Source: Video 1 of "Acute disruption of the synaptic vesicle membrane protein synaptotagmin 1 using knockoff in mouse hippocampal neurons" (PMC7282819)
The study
The authors develop a drug-controlled way to cut membrane proteins in living cells, using the hepatitis C virus NS3/4A protease, a short cleavage site and a protease inhibitor, and apply it to synaptic vesicle proteins in cultured neurons.

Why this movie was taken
It is part of testing the method on a model substrate, SELF-mito. This is one fusion protein containing a mitochondrial outer-membrane anchor (from OMP25), the cleavage site (attenuated version, ADVVCC/QMSY), the fluorescent protein msGFP and the protease. The grey signal is msGFP. The field is a dendrite of a cultured rat hippocampal neuron, in a single panel. The inhibitor paritaprevir is washed out for this experiment; the exact delay between washout and the first frame is not stated. Z-stacks were taken every 10 min by fast Airyscan (Zeiss 880), for about 6 h; the clock reads 00:10 to 05:50 (h:min). How each stack was turned into one image is not stated. Scale bar 5 µm.

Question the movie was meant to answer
Does the distribution or brightness of the msGFP signal in the dendrite change over time after inhibitor removal, and if so, how and when?

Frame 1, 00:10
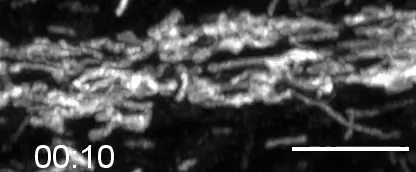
The dendrite is packed with mitochondria, and msGFP is still held on their outer membranes, so most of the visible SELF-mito appears uncut. OMP25's tail anchor normally inserts in the outer membrane with the fused domains facing the cytosol. The protease is built into the same protein, so it can cut its own linker, probably within one molecule, without waiting for a partner. Paritaprevir occupies the active site and prevents this. As the drug leaves, cleavage should free msGFP from its anchor, and a small soluble protein would then spread through the cytosol within seconds to minutes over this distance. The slow steps should therefore be drug dissociation and clearance, plus cutting at the attenuated site. The movie probes that timing by asking when signal moves from organelles to cytosol.

Here, msGFP marks tubules running mostly along the shaft, the usual arrangement of dendritic mitochondria transported on microtubules. The cytosol between them is dark, and no diffuse fill outlines the shaft or any spines, so little free msGFP has accumulated. Brighter patches probably reflect overlapping mitochondria or uneven expression. Isolated rods and a thin, long tubule outside the shaft are probably mitochondria in fine neighbouring neurites, although no marker identifies those processes.

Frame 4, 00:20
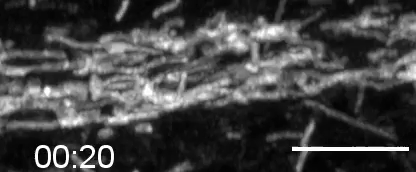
The dendrite has rearranged its mitochondria, and msGFP still sits mainly on their outer membranes, so any cleavage has released too little to separate from movement. Tubules remain crisp and no diffuse fill reveals the shaft or spines. The darkest parts of the shaft are only slightly less dark than before, which could be a first trace of free msGFP or simply narrower gaps. Protease in most molecules is probably still inhibited, or cutting at the attenuated site is still too slow to build up a clearly visible free pool.

The network itself looks different: clumped mitochondria now lie in longer, more parallel strands. Motor-driven transport along microtubules, with fusion and fission, could do this easily, since motors cover micrometres in seconds; 10-min sampling cannot separate these or trace most tubules. Outside the shaft, at least two rods and the long thin tubule have largely kept their places, while several other rods have newly appeared, one of them bright, so mobility is mixed.

The brightest patches have dimmed as the mitochondria spread out, which favours overlap over uneven labelling as their cause. Early loss of msGFP could contribute, but with so small a cytosolic rise this is weak evidence for cutting.

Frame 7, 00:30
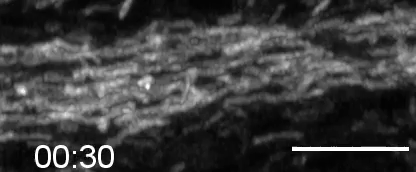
Cleavage may now be starting to show. The mitochondria are dimmer almost throughout the dendrite, and the spaces between many of them have gone from nearly black to grey, while the area outside the shaft stays dark. SELF-mito molecules that have lost paritaprevir would produce this pattern by cutting their own linkers and releasing msGFP into the cytosol. The evidence is only suggestive. The mitochondria have also rearranged into finer, more evenly spread strands along the shaft, closing the wide gaps, so blur from closely packed tubules or a focus shift could raise the grey level too. No spines have filled in, and most msGFP still outlines tubules, so a large uncut pool remains.

Outside the shaft, the long thin tubule and the rod near its far end are gone, while two other rods persist. Those losses fit transport or a focus change better than cleavage. Two compact bright spots within the shaft stand out from the dimmer network; they are probably overlapping or rounded mitochondria, or clustered protein.

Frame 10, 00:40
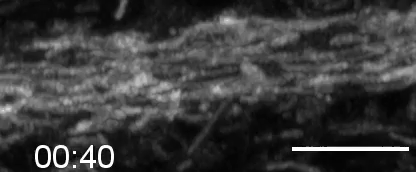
The dendrite probably continues to cut SELF-mito, with msGFP moving from the outer membranes into the cytosol. Mitochondria stand out less from their surroundings: the strands are dimmer and softer, and grey now fills most of the narrow gaps along the shaft, while most of the surrounding area stays dark. Two rods outside the shaft that kept roughly their places have also faded. Rearrangement explains that less easily than loss of msGFP, though bleaching or a focus shift could contribute. The tubules are still readable, so substantial uncut protein remains, as expected if drug release and attenuated-site cutting are gradual.

A few small round bodies now flank the shaft. They could be spine heads filling with free msGFP, but small mitochondria would look similar.

Mitochondria keep moving: the network is rearranged again, and a long, straight tubule has appeared obliquely beside the shaft, probably in a crossing neurite. The two compact bright spots are no longer recognisable, which favours transient overlap over stable protein clusters.

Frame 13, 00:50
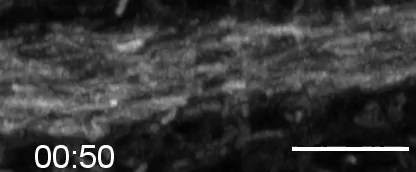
The dendrite probably keeps releasing msGFP into its cytosol. A grey haze now fills the shaft more evenly, including several gaps that were dark, and the shaft's lower border reads as a continuous edge against a dark exterior. Free msGFP confined by the plasma membrane would look like this, although closely packed, slightly defocused tubules would add to it. Cutting is far from complete: strands and a few bright segments, presumably mitochondria with uncut SELF-mito, still stand above the haze, and some dark gaps persist.

Mitochondria have rearranged again, and the oblique tubule beside the shaft has gone while the rod on the opposite side has stayed, so transport or local focus fits its loss better than cleavage.

The small round bodies noted at 00:40 are mostly no longer recognisable, which weakens the idea that they were filling spine heads. Fainter rounded or curved profiles now lie outside the shaft, but none is clearly joined to it by a neck, so they could be spines, other neurites or mitochondria.

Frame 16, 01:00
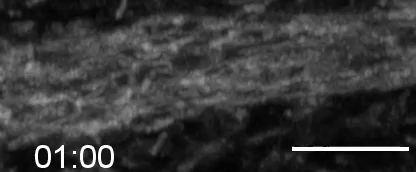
The dendrite probably keeps shifting msGFP from mitochondria into its cytosol. The brightest mitochondrial segments of 00:50 are gone and none as bright has replaced them, so the shaft is now more even, a grey field with only slightly brighter strands. Mitochondrial rearrangement alone could remove individual bright overlaps, but the loss of contrast along the whole shaft fits continued cutting better. Bleaching could add to the dimming, though it would not fill the gaps. Fine strands and short rods remain readable, so some SELF-mito is still uncut.

Several dark pockets persist inside the shaft. Free msGFP should diffuse into any open cytosol, so either the soluble pool is still small or organelles that exclude it occupy those pockets.

Outside the shaft, the rod that has kept its place has dimmed slightly, while a new oblique rod has appeared on the opposite side. The rounded profiles there have mostly faded or gone, giving no support for spine filling.

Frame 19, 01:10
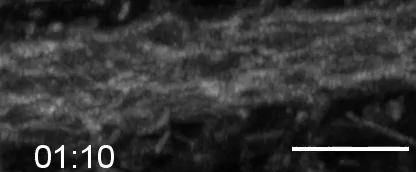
The dendrite shows no clear further release of msGFP over these ten minutes; the main change is another rearrangement of its mitochondria. Longer strands now run along both margins of the shaft, so mitochondria still carry some uncut SELF-mito. A few overlapping segments stand out again, but only relative to dimmer surroundings: none regains the brightness of the segments lost at 01:00, so that loss is not reversed and still fits cutting, with bleaching a possible contributor.

The grey between strands persists but is no brighter, and slightly dimmer in places. Slow cutting could be continuing beneath this, with bleaching, focus or msGFP spreading beyond the field offsetting it. Dark pockets have changed position, which fits shifting organelles or gaps between mitochondria better than fixed compartments.

Outside the shaft, both rods have stayed near their places, probably as stationary mitochondria in other neurites. A thin oblique tubule and a rounded body have newly appeared nearby; neither visibly joins the shaft, so they do not show spine filling.

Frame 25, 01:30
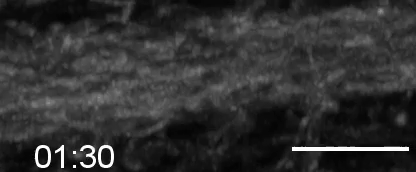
The dendrite probably goes on losing anchored msGFP slowly, but its cytosolic pool no longer visibly grows. At 01:20 its mitochondria had rearranged but still included bright segments; by 01:30 most of these have dimmed, and the strong strands along the margins have broken into fine, low-contrast streaks over a more even grey. Several large dark pockets have filled or shrunk, as diffusing msGFP would allow, though shifting mitochondria could also close them. The grey itself is not brighter than at 01:10, so release is now small, or is balanced by bleaching or dilution into the rest of the neuron. Remaining streaks imply some uncut SELF-mito.

Faint strands appeared beside the lower margin at 01:20 and by 01:30 run from within the shaft outward across it. They could be mitochondria in a thin branch, or a labelled neurite crossing the dendrite; a cytosolic fill is possible but unproven. The oblique tubule and the short rod below the shaft have gone, while the rod above persists but is fainter and changed in shape.

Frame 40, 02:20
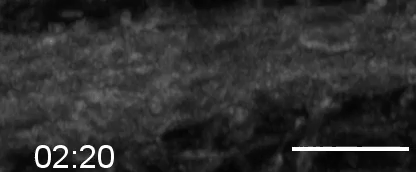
The dendrite finishes most of what remains of the redistribution, gradually and with only a small further change. Parallel strands are resolved again at 01:40, so some SELF-mito was then still uncut, but they stand out only about half as much as the tubules of 00:10, and some of that is background texture. From 01:50 strands gave way unevenly to short patches, and by 02:20 most of the shaft is a low-contrast, mottled grey with little lengthwise order. A large soluble pool, mottled by organelles that exclude it, would look like this. A curved tubule near the upper margin is still resolved, which argues against complete defocus and suggests that some msGFP remains anchored.

The grey has not brightened; the shaft is about 8% dimmer overall. Dilution into the rest of the neuron, bleaching or msGFP turnover could explain that, but none can be singled out.

The process at the lower margin has kept its place for 50 minutes, favouring a stable branch or crossing neurite over passing mitochondria. A rounded body farther along the same margin brightened around 01:50, then disappeared by 02:10, so it was not steadily filling.

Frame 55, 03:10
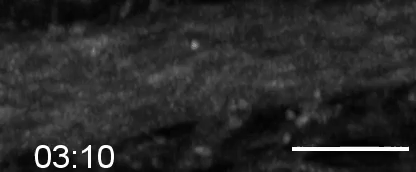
The dendrite now holds msGFP mostly as a diffuse shaft signal, with no measurable further loss of mitochondrial contrast, so bulk release has largely run its course. Throughout these 50 minutes the shaft stays a mottled grey, and the long parallel strands of 01:40 do not return, which supports a lasting redistribution rather than one more mitochondrial rearrangement. The curved tubule is gone by 02:30. Short rods stand out briefly at 02:30 and 03:00, so some mitochondria probably still carry uncut SELF-mito. At 03:10 a compact spot of roughly half a micrometre appears mid-shaft, where none was distinguishable ten minutes earlier. It therefore either moved in or came into focus; it could be a rounded mitochondrion or aggregated protein.

The shaft dims by about 13%, including its darkest parts, so loss of free msGFP through dilution, bleaching or turnover now exceeds any new release.

Below the shaft, one rounded body stays near the same place from 02:40, and several small ones cluster beside the lower margin by 03:00. Spine heads containing free msGFP are possible, but no necks are resolved. The process there becomes hard to tell from these bodies, so its identity stays open.

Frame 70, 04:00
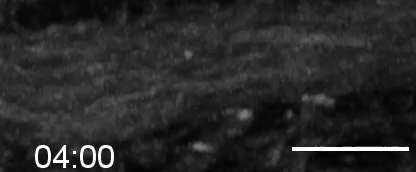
The dendrite keeps most of its msGFP in the diffuse pool, with no clear new burst of release. Its shaft stays a mottled, low-contrast grey and ends about 6% dimmer, so loss through bleaching, turnover or dilution probably still exceeds any remaining cutting. By 04:00 a few faint, long strands run lengthwise again. They are far weaker than those of 01:40 and probably mark mitochondria with a small uncut remainder, although cytosol channelled between organelles that exclude msGFP could look similar.

The compact spot in the shaft persists for all 50 minutes, drifting only slightly; it is brightest around 03:20–03:30 and then fades. Unlike the early transient spots, it is a stable object: a rounded mitochondrion, an aggregate or perhaps a lysosome holding msGFP.

Below the shaft, one body recurs near its place and others sharpen by 03:50–04:00, standing out above the shaft. The recurring body's site was dark when mitochondria were brightest at 00:10 and became brighter from about 02:00, the opposite of a mitochondrion shedding its label. A spine head or neurite swelling filled by free msGFP therefore fits its timing better than a resident mitochondrion. Free msGFP should not, however, be much more concentrated there than in the shaft, and no neck is resolved, so a trapped or clustered pool, or an organelle arriving later, stays possible.

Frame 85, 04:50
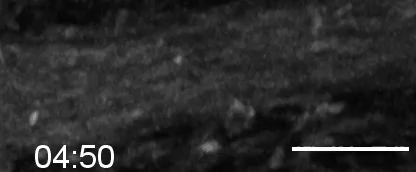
The dendrite has settled into a near-plateau, with most of its msGFP still diffuse in the shaft and no sign of further bulk release. The faint lengthwise strands of 04:00 lose definition by 04:20, and only short, weak streaks appear afterwards, so any uncut SELF-mito on ordinary mitochondria is probably small. Shaft brightness shows no clear trend, suggesting that release and loss are now both slow.

Two compact bodies break this uniformity. The earlier spot is still there, drifting slightly, and its fading has not continued. A second, oval body, tilted across the shaft, emerges around 04:30 and is brightest at 04:50 while staying in place. It could be a rounded mitochondrion with uncut protein, an aggregate or an end-on spine; movement into focus could explain its brightening.

Below the shaft, several bodies fluctuate in shape and brightness but stay near their places. That favours anchored structures, such as spines or swellings of neighbouring neurites, over travelling mitochondria, though no necks are resolved.

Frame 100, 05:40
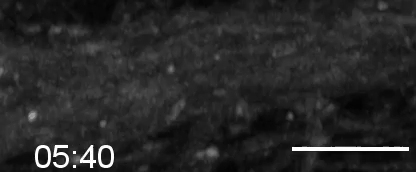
The dendrite stays on its plateau, with msGFP mostly diffuse and no sign of another wave of release. The shaft remains a mottled grey, perhaps slightly dimmer by 05:40, and no long mitochondrial strands return. That makes the early change, mostly over by 01:00 and complete to the eye by about 02:00, look lasting, as expected if most SELF-mito has been cut. Slow bleaching, turnover or dilution could account for any residual dimming.

The oval body in the shaft changes shape while keeping roughly its place: it is rounder at 05:00, has a faint tail at 05:10, is a dim, oblique streak at 05:20, and is compact again by 05:30–05:40. This weakens my aggregate reading and fits a flexible mitochondrion with some uncut protein, or a motile spine seen end-on. The older spot holds its brightness and drifts slightly. Other small round bodies come and go, so they could be short mitochondria, vesicular organelles or spines passing through focus.

At the lower margin, a process is visible again by 05:30–05:40 at the place of the one seen at 01:20–02:20, which favours a stable branch or crossing neurite, seen only intermittently, over passing mitochondria.

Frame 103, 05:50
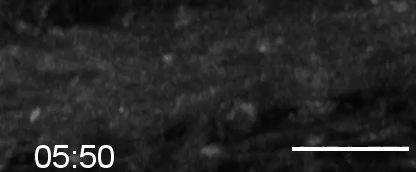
The dendrite ends on its plateau, with msGFP spread diffusely through the shaft and no further bulk release visible. Shaft brightness is slightly lower, within its recent fluctuation, and the faint, short streaks near its middle are far weaker than the early mitochondrial strands, so little uncut SELF-mito probably remains there.

The oval body lengthens into a tilted rod without leaving its place, again favouring a flexible mitochondrion with residual anchored msGFP over a rigid aggregate, though a motile spine is not excluded. A compact mid-shaft spot seems to have shifted by about half a micrometre, other small bodies vanish or appear, and one below the shaft holds its position but dims. Organelle movement or focus could explain these changes without new cleavage.

Overall, msGFP seems to go from mitochondria to cytosol gradually, with most of the change between 00:10 and 01:00 and the rest by about 02:00. In that first hour the darkest parts of the shaft doubled in brightness while the brightest halved, which bleaching or turnover alone cannot produce. The later dimming is harder to assign: bleaching, dilution and turnover cannot be separated here.

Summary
SELF-mito carries its own protease, so paritaprevir is what keeps msGFP tethered to the mitochondrial outer membrane. Once the drug leaves, each molecule can cut its linker, and the freed msGFP should diffuse through the cytosol within seconds to minutes. The pace over tens of minutes to two hours therefore probably reflects drug loss and cutting at the attenuated site.

At 00:10–00:20 msGFP outlined crisp mitochondria with dark cytosol between them, so little had been released. From then to 01:00 the darkest parts of the shaft doubled in brightness while the brightest halved, and most of the mitochondrial contrast was lost. A rod that stayed in its place beside the shaft also dimmed, by about half between 00:20 and 01:00, so movement need not be invoked to explain loss of label. Mitochondria rearranged between most early frames, and strands could still be resolved at 01:10 and 01:40, but with much lower contrast than at the start, so the anchored pool was by then small. By about 02:00 the shaft was mottled and diffuse, and contrast did not fall further. Weak strands at 04:00 may hold residual uncut protein. Shaft brightness fell to about 60% of its starting value by 01:30 and to about 40% by 05:50.

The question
Yes, both change. msGFP goes from mitochondrial (00:10) through mixed (00:40) to largely diffuse (01:00), with the remaining change complete by about 02:00, and it stays diffuse at 04:00 and 05:50. The exact onset, between 00:20 and 00:30 on this clock, is uncertain because mitochondria also moved, and the washout delay is unknown.

Brightness falls steeply in the first 90 minutes and slowly later. Early on the gaps brighten while mitochondria dim, so bleaching or turnover alone cannot explain the change; spreading the same molecules through a larger volume can, with bleaching adding to it. After about 02:00 the diffuse signal itself declines, and bleaching, turnover and dilution into the rest of the neuron cannot be separated. Without a drug-maintained or protease-dead control in this movie, cleavage is the best explanation but is not proven.

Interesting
1. Mitochondria rearranged so extensively between early frames that the pattern was largely replaced every 10 min. Other work found about 25–30% of mitochondria mobile at any time in cultured hippocampal dendrites, with no significant change from 6 to 14 days in vitro (PMC5400476), whereas mitochondria in intact retinal ganglion cell dendrites all but stop as the dendrites mature (PMC4749546). The turnover here may thus be partly normal for culture, with small focus changes or an effect of overexpression adding to it. My confidence is low to moderate. Imaging a separate matrix marker every few seconds, with and without SELF-mito, would test it.

2. Two compact bodies appeared in the shaft only after it had become diffuse (03:10 and about 04:30) and lasted to the end; one drifted by about a micrometre and the other changed shape in place. They could be mitochondria with cleavage-resistant protein moving in, lysosomes or aggregates holding msGFP, or spines seen end-on. I am confident of their late appearance and persistence but not of their identity. Mitochondrial, lysosomal and membrane markers would distinguish these.

3. Several rounded bodies at both margins recur at the same places for hours. At least one site was dark while mitochondria were bright and brightened later, as expected if free msGFP fills spine heads or swellings of neighbouring neurites. No necks are resolved, and some are brighter than the shaft, which simple filling does not explain. A membrane or postsynaptic marker would test it.

4. Mitochondria did not visibly regain label during the late plateau. If neurons still make SELF-mito, new molecules may cut themselves before or soon after insertion; synthesis may instead be slow. This is a guess. Re-adding paritaprevir late should relabel mitochondria if synthesis continues, and cycloheximide should block that.

